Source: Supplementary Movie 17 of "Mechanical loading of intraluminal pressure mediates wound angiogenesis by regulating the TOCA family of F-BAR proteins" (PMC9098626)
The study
The authors ask how blood pressure inside a vessel (intraluminal pressure) affects vessel growth during wound healing. They use zebrafish and an on-chip model, in which human umbilical vein endothelial cells (HUVECs), seeded in one channel of a microfluidic device, migrate into a neighbouring fibrin-collagen gel and form vessel sprouts. Human lung fibroblasts sit in a separate channel, and the medium contains VEGF. Hydrostatic pressure can be applied to the inside of the sprouts and removed.

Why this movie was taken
To follow a sprout over a long period after its internal pressure load was released. It is a single-panel, label-free differential interference contrast (DIC) time-lapse, so there are no fluorescent markers. Frames are 15 min apart; the printed clock (h:min) runs from 00:00 to 55:15. The scale bar has no printed length; the bar for the matching figure panel is 50 µm. The clock and the methods indicate that filming starts after release; how long pressure had been applied is not clearly stated.

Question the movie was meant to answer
What do the shape and length of the sprout do in the hours after internal pressure is removed?

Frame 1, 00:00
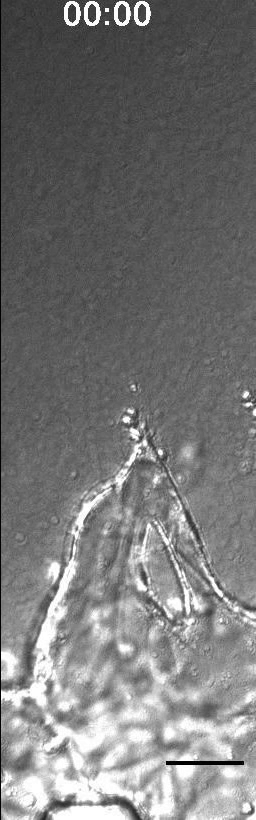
HUVECs that have left their channel, at the base, form a sprout that invades the cell-free fibrin-collagen gel toward the tip. VEGF in the medium, probably with factors from the fibroblasts in their separate channel, drives this invasion. In angiogenic sprouts generally, tip cells pull on the matrix and lead, while followers keep their junctions, migrate behind them and enclose a lumen continuous with the parent vessel. Fluid pressure in that lumen pushes outward, stretching the endothelial wall against the gel; actomyosin tension in the cells and the gel's elasticity push back. In this kind of on-chip assay, pressure widens branches and lumen expansion slows branch elongation (PMC12304211). Filming begins after this load was released, so the experiment asks whether a relieved wall recoils, narrows or resumes elongating.

At this moment the sprout is wide-based and tapers to a pointed tip, its walls sharply outlined by DIC contrast at the cell-gel boundary. The broad interior is probably lumen. Supplementary Movie 16 appears to show this same sprout through its release: one branch narrows abruptly by about 14% and its walls roughen. Here the wall is smooth and spread again, so some time has probably passed since release. The spindle-shaped enclosure inside is probably a gel island between two branches, because it widened there as the branches narrowed. Small round bodies just ahead of the tip could be blebs or cell fragments. The gel beyond is uninvaded, leaving room for any elongation.

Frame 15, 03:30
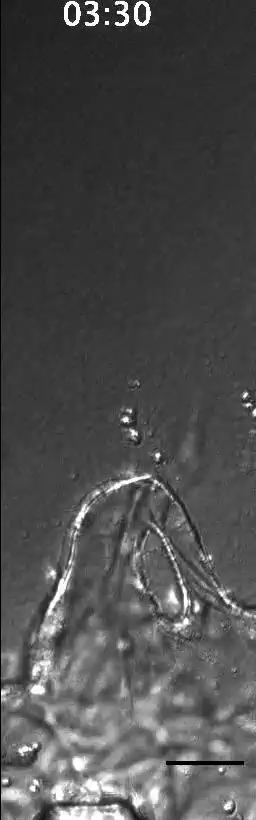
The sprout is shortening rather than elongating: its leading cells have given up their foremost position and the front has relaxed from a point into a blunt dome. The tip withdraws about 25 µm in two steps. About half comes in the first half hour; the tip then nearly holds, still pointed, until about 01:00, and the rest follows by about 02:30 as the point is lost. A purely elastic gel recoil should finish sooner and more smoothly, so actomyosin contraction with tip adhesions failing in turn is more likely, though slow viscoelastic relaxation may contribute; the exact time since release is unknown.

The base stays broad and the shoulders become convex, so the sprout has not collapsed. A smooth arc suggests that wall tension now outweighs local tip traction, with lumen contents still supporting it. The inner enclosure also rounds from a spindle to an oval, consistent with less axial stretch.

The small bodies ahead of the tip stay put as it recedes, so they are probably fragments or debris in the gel rather than attached blebs. Beside the tip, a blurred shape lengthens forward, possibly a cell protrusion in another focal plane.

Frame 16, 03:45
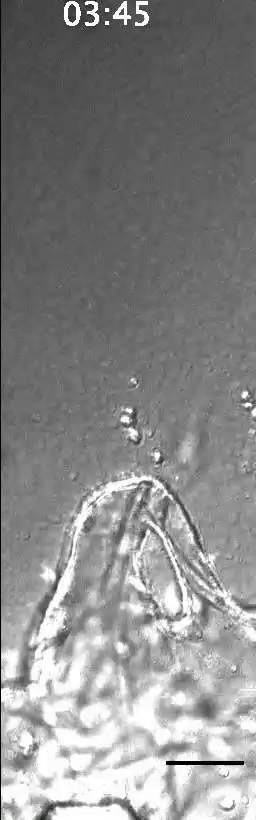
The sprout is essentially holding its shape over these 15 minutes. Its blunt front keeps the same position relative to the stationary bodies in the gel, and its flanks, broad base and oval inner enclosure are unchanged. The whole field brightens at once, including the empty gel, so this is an illumination or exposure change. The brighter base is not evidence of cells rounding, dying or accumulating there.

The fast early withdrawal has therefore given way to a near balance, in which wall tension and gel recoil are probably matched by adhesion to the matrix and by whatever fluid remains inside. The leading cells have not visibly resumed invasion. However, endothelial cells in gels typically advance only a few micrometres in this time, so one quiet interval cannot separate a true arrest from slow creep or a pause before regrowth.

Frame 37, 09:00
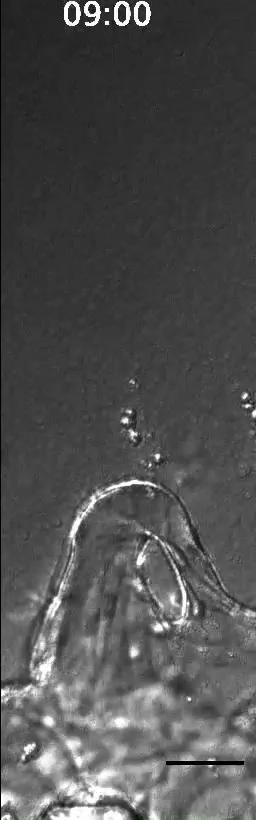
The sprout has stopped shortening, but its leading cells keep testing the gel and losing their hold: the front stays within a few micrometres of the same position for over five hours while local points form and vanish. The far shoulder sharpens into a corner around 04:15-04:45. The apex draws out a fine point toward the nearest stationary body around 06:00-06:15 and again at 08:30. At 08:45 the far shoulder bears a short spike, which is gone by 09:00, leaving a smooth dome. Each point lasts less than about an hour, so leading cells probably still protrude and pull, but their adhesions fail under wall tension before the wall can follow.

Inside, the oblique streaks that reached the tip draw back from it and lie more along the sprout axis. They may be elongated cells or wall folds rearranging as axial stretch falls, though a focus shift could contribute. The enclosure persists with a rounder apex. The blurred shape beside the tip shortens and fades, so if it was a protrusion, it did not lead to sustained invasion. The earlier pause was therefore a lasting arrest of the outline, but not of activity at the front.

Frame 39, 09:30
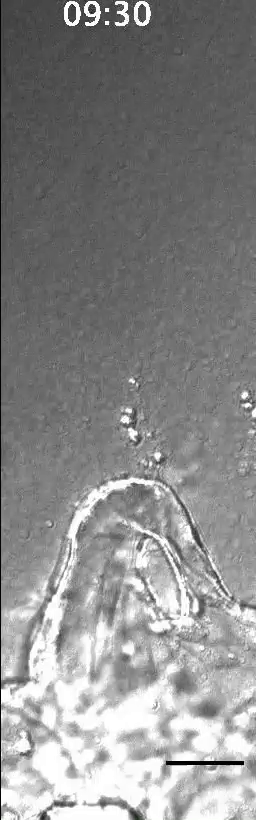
The sprout stays arrested: over this half hour its front keeps the same distance from the stationary bodies in the gel, and its flanks and inner enclosure hold their shape. This supports the earlier reading that wall tension and gel recoil are balanced by matrix adhesion, perhaps with residual fluid support. It shows neither renewed recoil nor VEGF-driven invasion resuming at the tip.

Arrest of the outline need not mean that the cells are still. Axial streaks inside the lower sprout change form slightly from frame to frame, which could reflect endothelial cells shuffling along the wall, but out-of-focus structure could give the same impression.

The empty gel brightens along with the sprout at 09:30, as in the earlier illumination or exposure jump, so the near-white base and apparently thicker wall at the front are not evidence of cell crowding, rounding or death.

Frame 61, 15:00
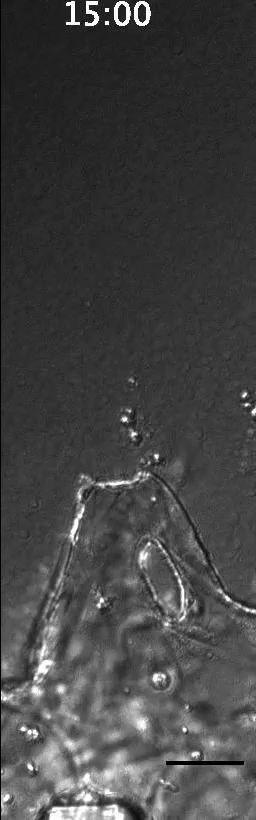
The leading cells now pull on the gel more persistently, reshaping the sprout without clearly lengthening it. The apex is first drawn up to the stationary bodies at 10:45-11:00, by under 10 µm, and lets go by 11:15. The dome later gives way to facets: a small point appears on the far shoulder by 13:15, and after a brief relapse this corner lies roughly 25 µm closer to the tip by 15:00. A second corner sharpens opposite it, beside the stationary bodies, and the wall between them becomes flat to slightly concave. Focal adhesions with actomyosin traction could anchor such corners, with the wall taut between them. The loss of outward bulging suggests little remaining lumen pressure. The blurred process ahead of the tip reappears around 12:15, then weakens without leading an advance.

Within the sprout outline, a beaded strand about 55 µm long appears along the axis at 10:00. A compact granular body lies at its tipward end 15 minutes later and becomes a smooth, round body by 11:00, as if an elongated cell had lost adhesion and retracted. It turns granular again by about 13:00, possibly dying, though label-free DIC cannot confirm this. A second body nearer the base becomes distinct by 11:15 and stays round. The inner enclosure persists as a closed oval.

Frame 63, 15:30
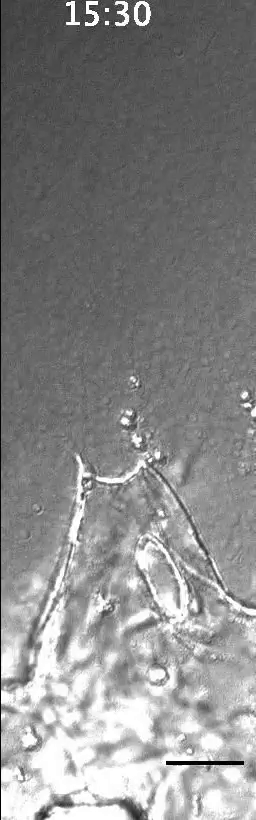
The endothelial cells at the two front corners are now sending protrusions into the gel, so local pulling is turning into exploratory invasion while the sprout body stays put. The corner beside the stationary bodies acts first, pushing out a short process of about 13 µm by 15:15 that has partly withdrawn by 15:30. The opposite corner then extends a thin spike of roughly 12 µm within the last 15 minutes. That is fast for whole-cell migration in gel, so it is more likely actin-driven protrusion, probably guided by VEGF, with new adhesions testing the matrix.

The wall between the corners sags into a clear concave arc, yet its middle neither advances nor retreats noticeably. It is probably a contractile edge held taut between two adhesive anchors, which strengthens the view that little outward lumen pressure remains. The inner enclosure is essentially unchanged. The general brightening includes the empty gel, so it says nothing about the cells.

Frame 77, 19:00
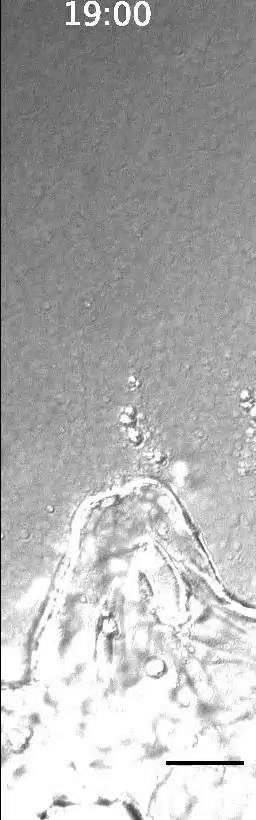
The leading cells have lost both front anchors in turn, so the exploratory invasion failed and the sprout shortened again. The far spike lasts until 15:45 and is gone by 16:00, leaving that corner roughly 20 µm behind the spike's tip. As it lets go, the corner beside the stationary bodies is drawn out into a prong about 20 µm long at 16:15-16:30, perhaps because it now carries more of the wall's tension or because its cell protrudes again. It then retreats about 15 µm by 17:15. These abrupt, one-sided releases suggest adhesion failure under actomyosin tension more than uniform gel recoil. The front then settles into a flattened dome, apart from a brief corner at the far shoulder at 18:15, with little further apex retreat.

Its return to a convex shape weakens my earlier inference of little lumen pressure: corner traction could have caused the concavity, and residual fluid or wall stiffness may still support the dome.

Inside, the granular body shifts baseward and a long axial structure becomes distinct beneath it, possibly an elongating endothelial cell or a wall fold. The enclosure persists, though one side becomes hard to trace as the image saturates. A blurred object beside the tip brightens without leading an advance.

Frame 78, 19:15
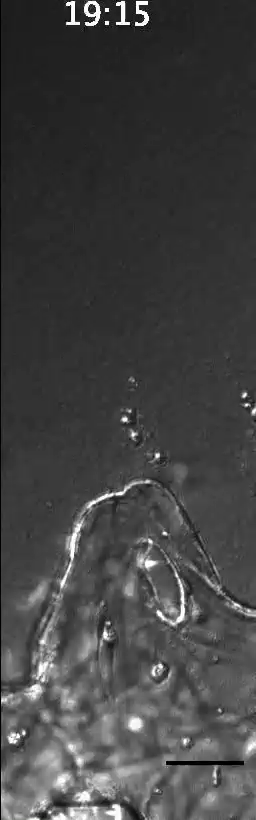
The sprout is holding the domed shape it reached after its front anchors failed. Its apex keeps the same distance from the stationary bodies in the gel, its flanks stay attached, and no new protrusion appears, so wall tension and matrix adhesion are again close to balance. A slight step persists in the front beside the apex, so tension along the wall may still be uneven.

The whole field, including empty gel, darkens sharply, so the loss of brightness is not cell loss or lumen emptying. It does reveal that the inner enclosure is still a complete oval with a crisp border, supporting a stable gel island or wall fold. The granular body now appears to lie within or over a spindle-shaped outline, so it may belong to an elongated endothelial cell rather than being a detached dying one. The other rounded body shows internal texture, but earlier saturation could have hidden it. The blurred object beside the tip dims with the field, so its earlier brightening was probably not biological.

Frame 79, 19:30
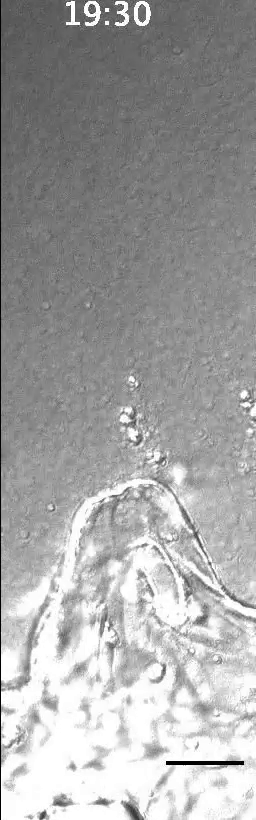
The sprout stays in mechanical balance over these 15 minutes. Its apex keeps its distance from the stationary bodies in the gel, both flanks hold their attachments, and the leading cells extend no new protrusion. The slight step beside the apex looks a little softer, which could mean wall tension is evening out, but the change is too small to separate from the altered contrast. Neither further recoil nor renewed VEGF-driven invasion is visible.

Deeper in the sprout, the rounded body and the granular body keep their positions, so nothing indicates a flow or collapse carrying them toward the base. The empty gel brightens along with the sprout, so the change is optical, and saturation now hides the rounded body's internal texture and part of the enclosure's border. This supports the suspicion that its earlier smooth look was saturation rather than a different cell state, and the whitened base is not evidence of cell accumulation or death.

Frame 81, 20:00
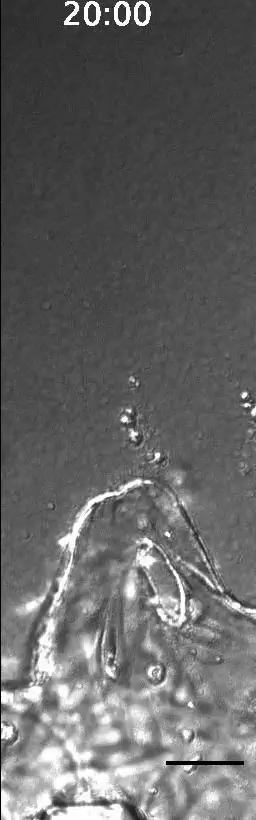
The sprout body stays in balance, but inside it one cell appears to be travelling toward the base. The granular body shifts about 23 µm baseward in 30 minutes, in two similar steps, with a long, thin outline trailing behind it toward the tip. The rounded body beside it stays put, arguing against bulk flow or collapse of the interior. An elongated endothelial cell crawling along the wall, with its thick end leading, is a likely explanation; a loose cell or its contents sliding along a fold remains possible. This strengthens the link to a spindle-shaped cell and shows that outline arrest does not mean cell arrest.

At the front, the apex hardly moves, while the wall between it and the far shoulder looks slightly straighter, hinting at renewed local tension. A tiny point has appeared on that flank, perhaps a new protrusion, but one frame cannot establish this. Dimming across cells and empty gel is optical; it only reveals cellular texture at the base.

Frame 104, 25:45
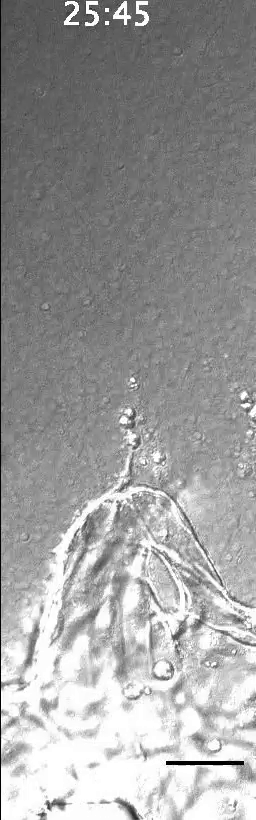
The leading endothelial cells have restarted invasion at the apex. Between 24:45 and 25:45 a thin process of roughly 25 µm grows from there and reaches the stationary bodies in the gel. This is probably actin-driven protrusion guided by VEGF. Unlike the earlier corner spikes it is central, and axial streaks inside the sprout now converge near its root, consistent with traction along the wall. The sprout body has not followed: its front has flattened into a broader dome, a few micrometres back. The tiny point on the far flank persists or recurs without growing.

Inside, the granular body loses its long outline by about 22:00 and looks beaded, then is a rounded body with a small fragment beside it by 23:45. My crawling-cell interpretation now looks less likely than a cell detaching, retracting and possibly dying.

The inner enclosure narrows and its baseward end becomes pointed, with new strands joining the flank, suggesting that neighbouring walls are being pulled or remodelled, though focus may contribute.

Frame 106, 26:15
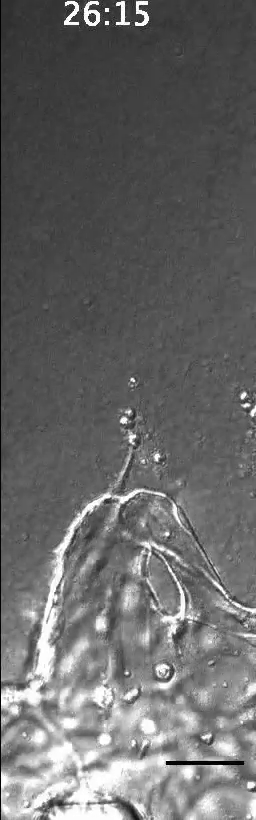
The leading cells are keeping their new apical process, and it now appears to bear load. It still reaches the stationary bodies and has straightened, while the wall at its root dips into a small notch, with a streak continuing into the sprout. Persistent adhesion with actomyosin tension along the process is likely, but the sprout body has not advanced, so this is anchorage rather than elongation so far.

Near the base, a ragged, beaded strand about 60 µm long is visible along the sprout axis at 26:00; 15 minutes later a compact granular body lies at its site. An elongated cell has probably lost adhesion, retracted and rounded up. Such beading and granularity suggest death, though label-free DIC cannot prove it, and saturation may have hidden the strand earlier. The sequence resembles that of the first granular body, which supports the detachment reading; that body's attached fragment is no longer beside it. Dimming of the whole field is optical, not cell loss. The inner enclosure is essentially unchanged.

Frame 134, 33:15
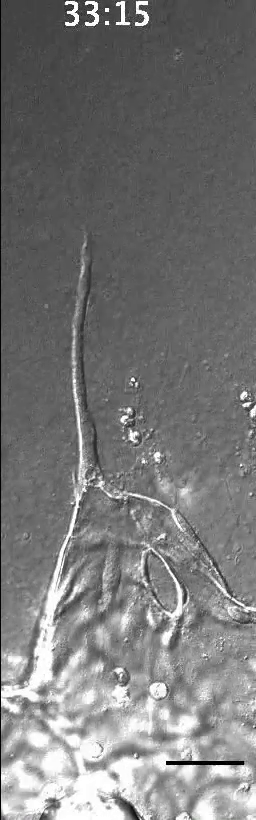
The sprout has switched from a stalled dome to a long, slender extension, led not by the old apical process but by a new tip on the shoulder facing away from the stationary bodies. A faint spike appears there by 27:30, is clear at 27:45, hesitates, then grows as its root broadens into a corner, gaining about 40 µm in the two hours to 30:00. In the next interval the tip lies about 60 µm farther on, a thicker shaft is already behind it, the apical process has gone and the front wall beside the root is broken. The tip gains about 20 µm more by 31:00, under 20 µm by 32:00 and almost nothing afterwards.

That single jump outpaces typical endothelial invasion, and it may not be real speed: the base and front wall also change as much at this step as they normally do in two to four hours, so frames may be missing despite the even clock, and focus may contribute. A VEGF-guided tip cell protruding by actin, with cell body following, remains the likely process.

The apical process lost out to its neighbour, correcting my suggestion of persistent anchorage. The leading flank straightens and the dome becomes a cone as traction draws the wall toward the new root, while the rest of the front barely advances. The shaft shows no clear lumen.

Near the base, the rounded and granular bodies appear to shift independently, suggesting loose cells in a fluid-filled lumen.

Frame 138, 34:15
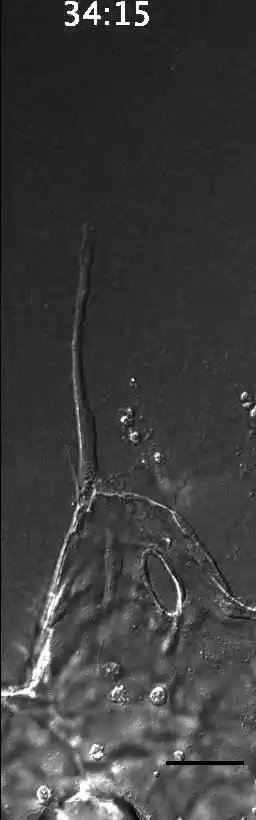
The new sprout extension is consolidating rather than advancing: its tip gains at most a few micrometres over this hour and the shaft keeps its length and gentle curve. Unlike the earlier spikes, it has not retracted several hours after its burst, so its adhesions probably hold against actomyosin tension and gel recoil.

Remodelling continues at its root. The dip in the front wall beside the shaft gradually straightens, and two closely spaced outlines become clearer along the leading flank. The wall is probably tightening while follower cells or overlapping cell margins rearrange there, though focus could contribute. A fine side process at the root may be a filopodium. No lumen is evident in the shaft.

Near the base, the upper body shifts only a few micrometres relative to its neighbours, with no sign of sustained flow. Field-wide dimming reveals granularity in several round bodies. Saturation could have hidden this texture, so it does not show that they have just begun dying. The inner enclosure is stable.

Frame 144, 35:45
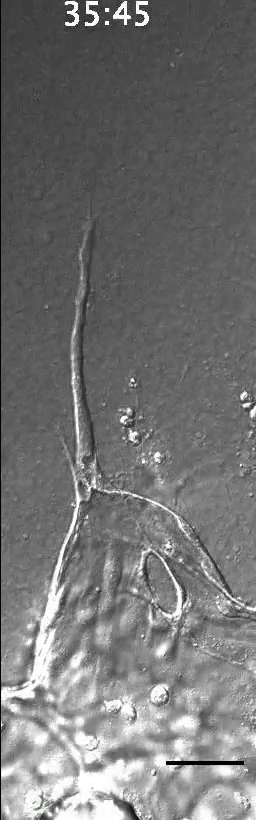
The elongated sprout is consolidating while its cells probe the gel again. The shaft holds its length, its body gaining only a few micrometres at the tip, but a faint, hair-thin process is visible ahead of it by 35:45, and the side process at its root is somewhat longer. Both are probably filopodia, built from bundled actin and perhaps sensing VEGF and matrix, though brighter illumination makes thin structures easier to see. The shaft looks slightly fuller near its tip, possibly from cytoplasm or the cell body moving forward. It still shows no lumen.

Near the base, one granular body travels roughly 25 µm in 30 minutes, passes its neighbour and stays against it. The pair then turns together while the smoother body nearby stays put. This supports loose, mutually sticking cells rather than bulk flow. By 35:30 one bears a pointed projection, which could be a live protrusion, a retraction tail or a bleb, so I cannot call both dying.

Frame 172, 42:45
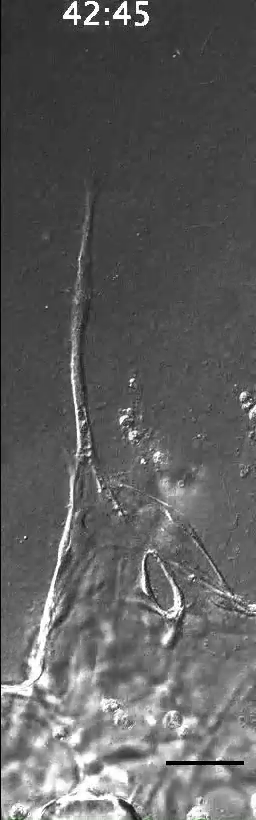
The new sprout extension is growing again, but slowly, and the wall behind it is being rebuilt. Its tip advances roughly 25 µm by 40:30, then gains nothing clear. This pace fits ordinary endothelial invasion better than the earlier burst did. The shaft tapers into a finer tip, consistent with continued actin-driven protrusion under traction.

The root changes more. It roughens and broadens, and by 42:45 the leading flank meets the shaft about 20 µm closer to the tip, so follower cells have probably moved into its base. The side process stays beside the root throughout, becoming shorter and blurrier by 42:45, so it is a persistent but non-leading protrusion that may be partly retracting or leaving the focal plane. Meanwhile a ragged strand develops from the root into the sprout, and the front wall beside it becomes thin and discontinuous. Cells are probably leaving or retracting from that wall, though focus could contribute. No lumen is evident in the shaft.

The enclosure narrows baseward. Near the base, the granular pair stays together while neighbouring bodies shift in different directions, again arguing against bulk flow.

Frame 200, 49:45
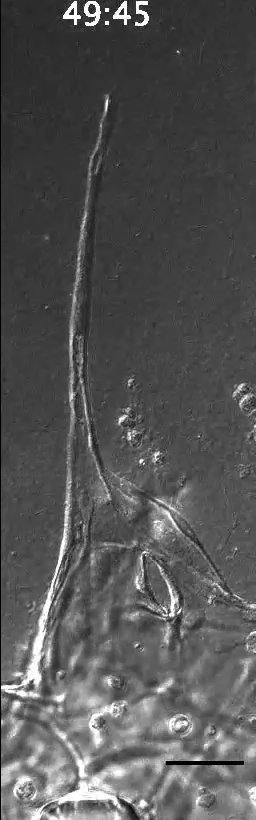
The sprout is elongating persistently, and its body is now following the tip. The tip gains roughly 55 µm over seven hours, advancing in steps with near-pauses between. It splays into a small fork around 44:00-45:00, probably competing filopodia, then resolves into one thin tip by 48:30. Unlike the earlier burst, this pace fits sustained VEGF-guided migration.

The shaft's root opens into a wedge: two separate outlines extend progressively tipward from about 44:00, so follower cells are probably moving in and a lumen may be starting, though DIC cannot show that it is open. From 44:00 an arched edge also sharpens between the leading flank and the enclosure, perhaps the lumen's front boundary or a cell margin.

The front wall beside the shaft becomes thicker and double-edged, correcting my suggestion that cells were leaving it. The ragged strand at the root largely disappears.

Near the base, the granular pair is apart at 46:15, so any adhesion between those bodies is probably weak.

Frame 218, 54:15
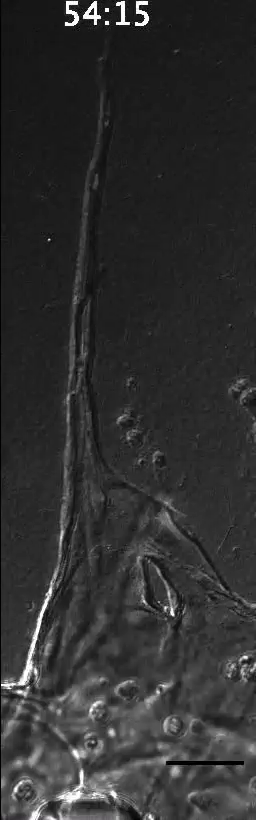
The sprout is still elongating, and its shaft is filling out behind the tip. The leading cell gains little for about three hours, its end briefly frayed as if by competing filopodia, then pushes roughly 25 µm forward after 52:45, ending in a hair-thin process. This again fits stepwise, VEGF-guided protrusion followed by consolidation; repeated advance and pause is also reported for tip cells in on-chip sprouts (PMC12304211).

Behind it the shaft thickens, and paired outlines enclosing narrow slits reach farther tipward, so more follower-cell bodies are probably moving in. The slits could be early lumen segments or gaps between overlapping cells; DIC cannot show whether they connect to the base. The arched edge between the leading flank and the enclosure fades late to a faint, broken line but can still be traced at 54:15, so this does not show that a lumen front has opened.

The front wall beside the root straightens, consistent with traction from the shaft. Near the base, rounded bodies touch, turn about one another, swap partners and separate, and a granular cluster drifts into view nearby. Their independent paths again argue for loose, weakly sticking cells rather than bulk flow.

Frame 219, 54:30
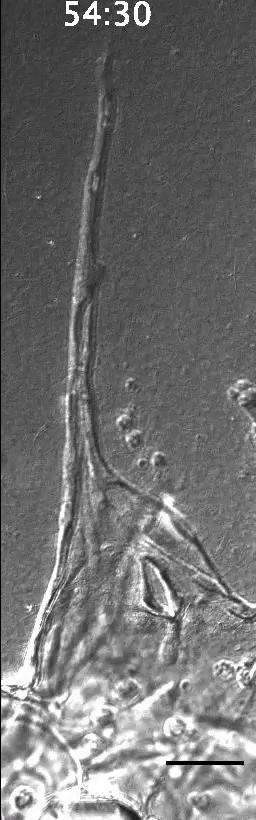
The sprout is holding its newly gained length over these 15 minutes. Its leading cell keeps the hair-thin process from the last push but does not clearly extend it, which fits the pause after protrusion seen before, when adhesions probably take up load. One interval cannot show whether invasion has stopped. The paired outlines and narrow slits in the shaft reach no farther tipward, so there is no new evidence of follower cells advancing or of a lumen opening. The front wall and inner enclosure also hold their position.

The focal plane changes abruptly at this step, along with the brightness: loose bodies near the base blur and bodies in the gel change appearance. The apparently wider shaft edge and sharper outlines beside the enclosure are therefore not evidence of cell growth. The slanting streak near the loose bodies was already present earlier and only becomes clearer, so it is a standing structure, perhaps an elongated cell or wall fold. The upper body stays in place, and any small shift of those below cannot be separated from the blur. The whitened base does not indicate cell accumulation or death.

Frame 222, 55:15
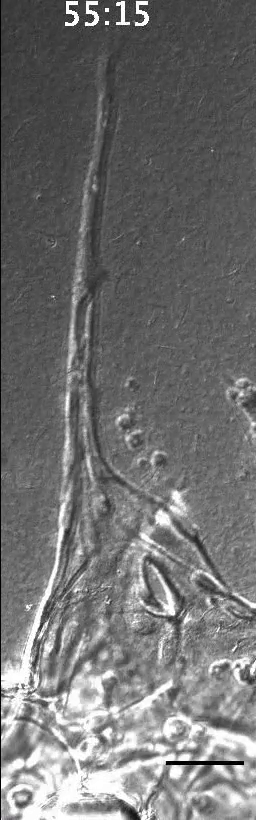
The sprout ends the movie still holding its length: the leading cell shows no clear advance over these 45 minutes. The outer shaft looks straighter and smoother, which could mean adhesions carrying tension along it, but the focus that jumped at 54:30 stays in the new plane and could produce the same look. The faint arched edge between the leading flank and the enclosure sharpens again in that plane, confirming that its fading was probably optical, not a lumen opening. A second lens-shaped outline near the far flank sharpens too and need not be new.

Near the base, one granular body moves about 10 µm toward the leading flank, mostly between 54:45 and 55:00, then looks elongated beside its neighbour. Other bodies hardly shift, again arguing against bulk flow.

Over the whole movie, this sprout first shortened and rounded, stalled for about a day while protrusions formed and failed, then elongated into a narrow shaft. Relief of pressure may have permitted that regrowth, but one sprout without a loaded control cannot show it.

